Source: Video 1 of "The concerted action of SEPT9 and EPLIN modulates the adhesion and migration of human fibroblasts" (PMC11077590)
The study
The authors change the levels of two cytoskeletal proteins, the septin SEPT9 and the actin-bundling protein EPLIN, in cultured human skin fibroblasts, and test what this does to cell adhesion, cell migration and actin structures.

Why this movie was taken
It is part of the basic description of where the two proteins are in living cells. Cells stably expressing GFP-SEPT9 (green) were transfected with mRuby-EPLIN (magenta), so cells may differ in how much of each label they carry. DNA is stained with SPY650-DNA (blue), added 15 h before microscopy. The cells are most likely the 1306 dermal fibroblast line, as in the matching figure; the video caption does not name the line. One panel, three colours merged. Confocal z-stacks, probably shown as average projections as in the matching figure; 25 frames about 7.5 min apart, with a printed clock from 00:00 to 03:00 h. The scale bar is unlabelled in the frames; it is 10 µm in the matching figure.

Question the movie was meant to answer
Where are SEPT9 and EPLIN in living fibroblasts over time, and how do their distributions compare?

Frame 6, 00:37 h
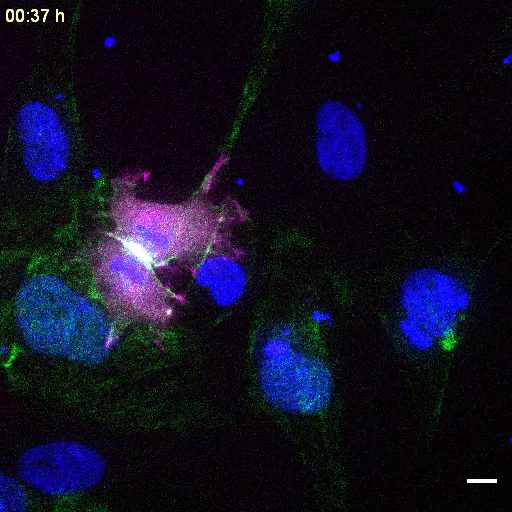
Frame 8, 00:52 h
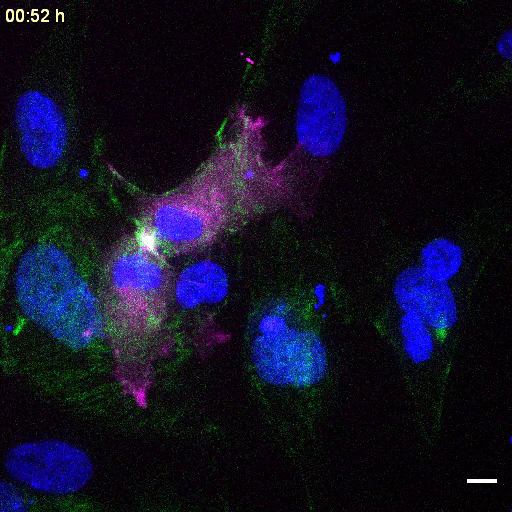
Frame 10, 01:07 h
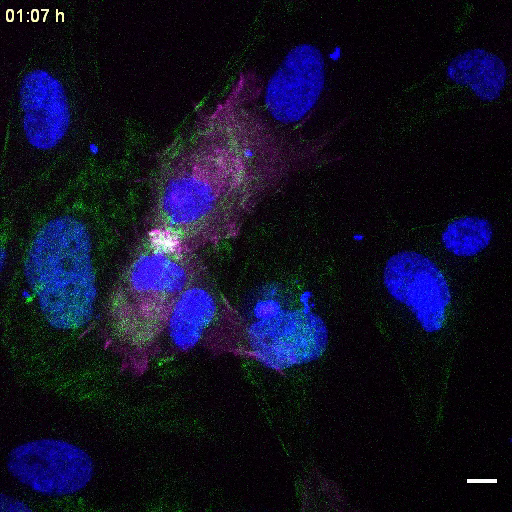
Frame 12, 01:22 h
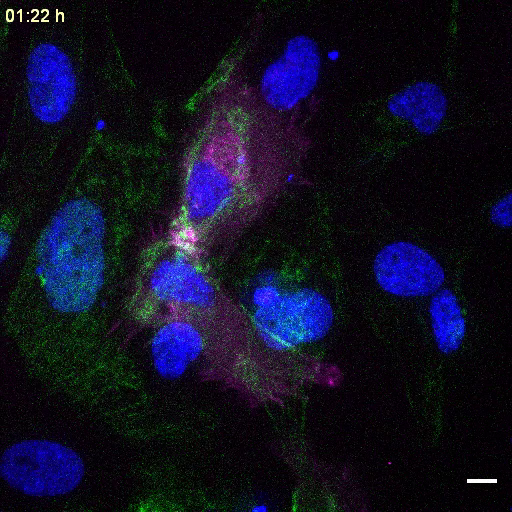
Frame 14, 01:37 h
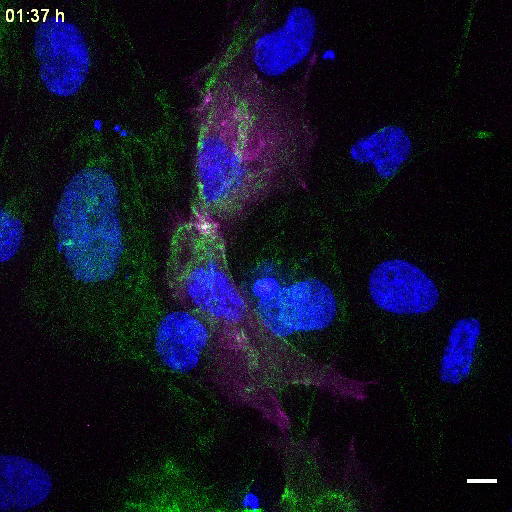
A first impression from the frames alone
SEPT9 and EPLIN start together at the division site, then sort apart and leave the connection in a changing order. Seen: both are saturated together at 00:30-00:52 h. By 01:15-01:30 h the zone resolves into EPLIN clumps interlaced with SEPT9 strands, then a shared core with a SEPT9 collar. At 02:15-02:22 h SEPT9 outlines the tether with little EPLIN. At 02:37-02:45 h SEPT9 is gone from the far end and only a faint EPLIN thread is detected. Inference: the scaffold may be handed over in stages, with septin bracing a neck under load and its loss coming before separation, while a residual EPLIN-marked membrane or actin thread breaks last. Thinning, bleaching and different detection limits could create part of the order. A staged SEPT9/EPLIN sequence is not described in the background.

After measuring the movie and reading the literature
Septin-poor stretch seen just before daughters separate
In the one human fibroblast division that could be examined, a short part of the last connection carried the actin-bundling protein EPLIN but almost no septin SEPT9 in the last two frames before the daughters separated, much as ordinary surface spikes on the same cell do.

A fibroblast with GFP-SEPT9 and mRuby-EPLIN divides and its daughters crawl apart. This is one division, with no membrane, actin, midbody or tension marker, and none of the three other movies can repeat it. Cause and mechanism are therefore untested.

The first reader's sequence holds in part. At furrowing (00:30) SEPT9 is already concentrated in the furrow and EPLIN is not, although EPLIN is partly clipped; Fig 1A shows the same. One frame later both fill the core and are clipped. From 01:07 to 01:30 the core opens into EPLIN clumps and SEPT9 strands, with correlation falling to 0.13-0.43, but it returns to 0.56-0.75 by 01:37-02:00. Sorting is real and passing.

As the daughters separate, a tether forms that looks like a tube with SEPT9 walls. EPLIN is dimmer there but measurable, so EPLIN has not left.

The best-supported result is narrow. In the last two frames before separation (02:30, 02:37), a segment near the upper daughter carries EPLIN and almost no SEPT9. At 02:37 EPLIN is 14.2 there and 14.8 just below, while SEPT9 is -0.7 and 22.5. Moving green by up to 3-4 pixels does not fill this gap, and the measured colour offset is at most half a pixel. Similar values at 02:07 and 02:15 depend on exact placement, and 02:22 hardly shows a gap. EPLIN-only windows occur in 5 of 5 frames in an unplaced scan, but SEPT9-only windows do too, and much of the last thread lies below that scan's strict noise limit. I cannot firmly say the gap lasted half an hour.

The ordinary explanation gained support. A spike on the upper daughter's edge is also EPLIN-positive and SEPT9-poor in 4 of 4 frames, probably the same spike throughout. The paper shows EPLIN at cell edges bounded by SEPT9, and long spikes when EPLIN is overexpressed. The final thread may be such an edge or fibre, pulled out, with the lower daughter's septin-lined tail below. Septin clearance before abscission is known in HeLa cells, and septin-lined fibroblast bridges broken by traction are known; both remain possible here. EPLIN at the furrow with SEPT2 is also reported, as cited in a review.

The source figure shows this division to 02:15 and the text says only 'colocalize'. A staged handover, septin bracing, and SEPT9 loss predicting breakage are not shown. This is a modest new case of a known kind.

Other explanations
1. Staged handover, SEPT9 removed from an abscission neck, EPLIN last (about 15%). For: septins leave bridge sites before Chmp4B arrives; the last visible thread at frame 22 lacks detectable SEPT9 in its upper part. Against: no order of departure is shown; SEPT9 is still on the lower part at frame 22, EPLIN was on the tether all along, and ordinary spikes look alike.
2. Septin-free midbody beside septin rings (about 8%). For: SEPT9 above and below, puncta at frames 18-21; septins are excluded from the midbody. Against: 4-8 um is long and nothing marks the midbody.
3. Thinning, detection limit, bleaching or colour offset (about 7%). For: frames 18-20 are sensitive to a 3-4 px shift and the mid-thread is below a strict null; 8-bit compressed video. Against at frames 21-22: shifts do not fill the gap, measured offset is <=0.5 px, and at frame 22 R is equal on both sides (14.2, 14.8) while G differs (-0.7, 22.5).
Septin bracing under load and SEPT9 loss predicting breakage are untested.

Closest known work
Nearest opened: PMC3909275 (passages): anillin-septin filaments build the bridge, make constriction sites and are then removed, before Chmp4B. Same: a late neck without septin. Differs: HeLa, no EPLIN, no long stretched tail. What is left as new is only the relative EPLIN/SEPT9 pattern along one late fibroblast connection.
PMC8600141 (opened): review of septin double ring, midbody exclusion, loss as ESCRT-III arrives; no EPLIN passage found.
PMC5823655 and PMC6702736, both opened: septin-7 stabilises human BJ fibroblast bridges later broken by traction; detached and replated cells, no EPLIN.
PMC8301816 (opened): cites Chircop 2009 for EPLIN at the furrow with myosin II and SEPT2, needed for cytokinesis; the 2009 paper was not read.
PMC5331220 (opened): F-actin is cleared at the abscission site.
PMC7176721 (opened by keyword): no EPLIN/LIMA1 passage.
PMC10341793: abstract only. PMC6620605: not available.

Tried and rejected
Rejected: joint start at 00:30; permanent sorting apart; EPLIN gone from the tether at 02:15-02:22; an intact EPLIN thread at 02:45. My own earlier claim of a gap lasting half an hour is withdrawn as a firm result: the shift test leaves 2 of 5 frames secure. Bleaching and a global colour offset do not explain frames 21-22. The frame 23 gap ratio was discarded (denominator at noise). The errors in a check are optimistic because bins were chosen after viewing.

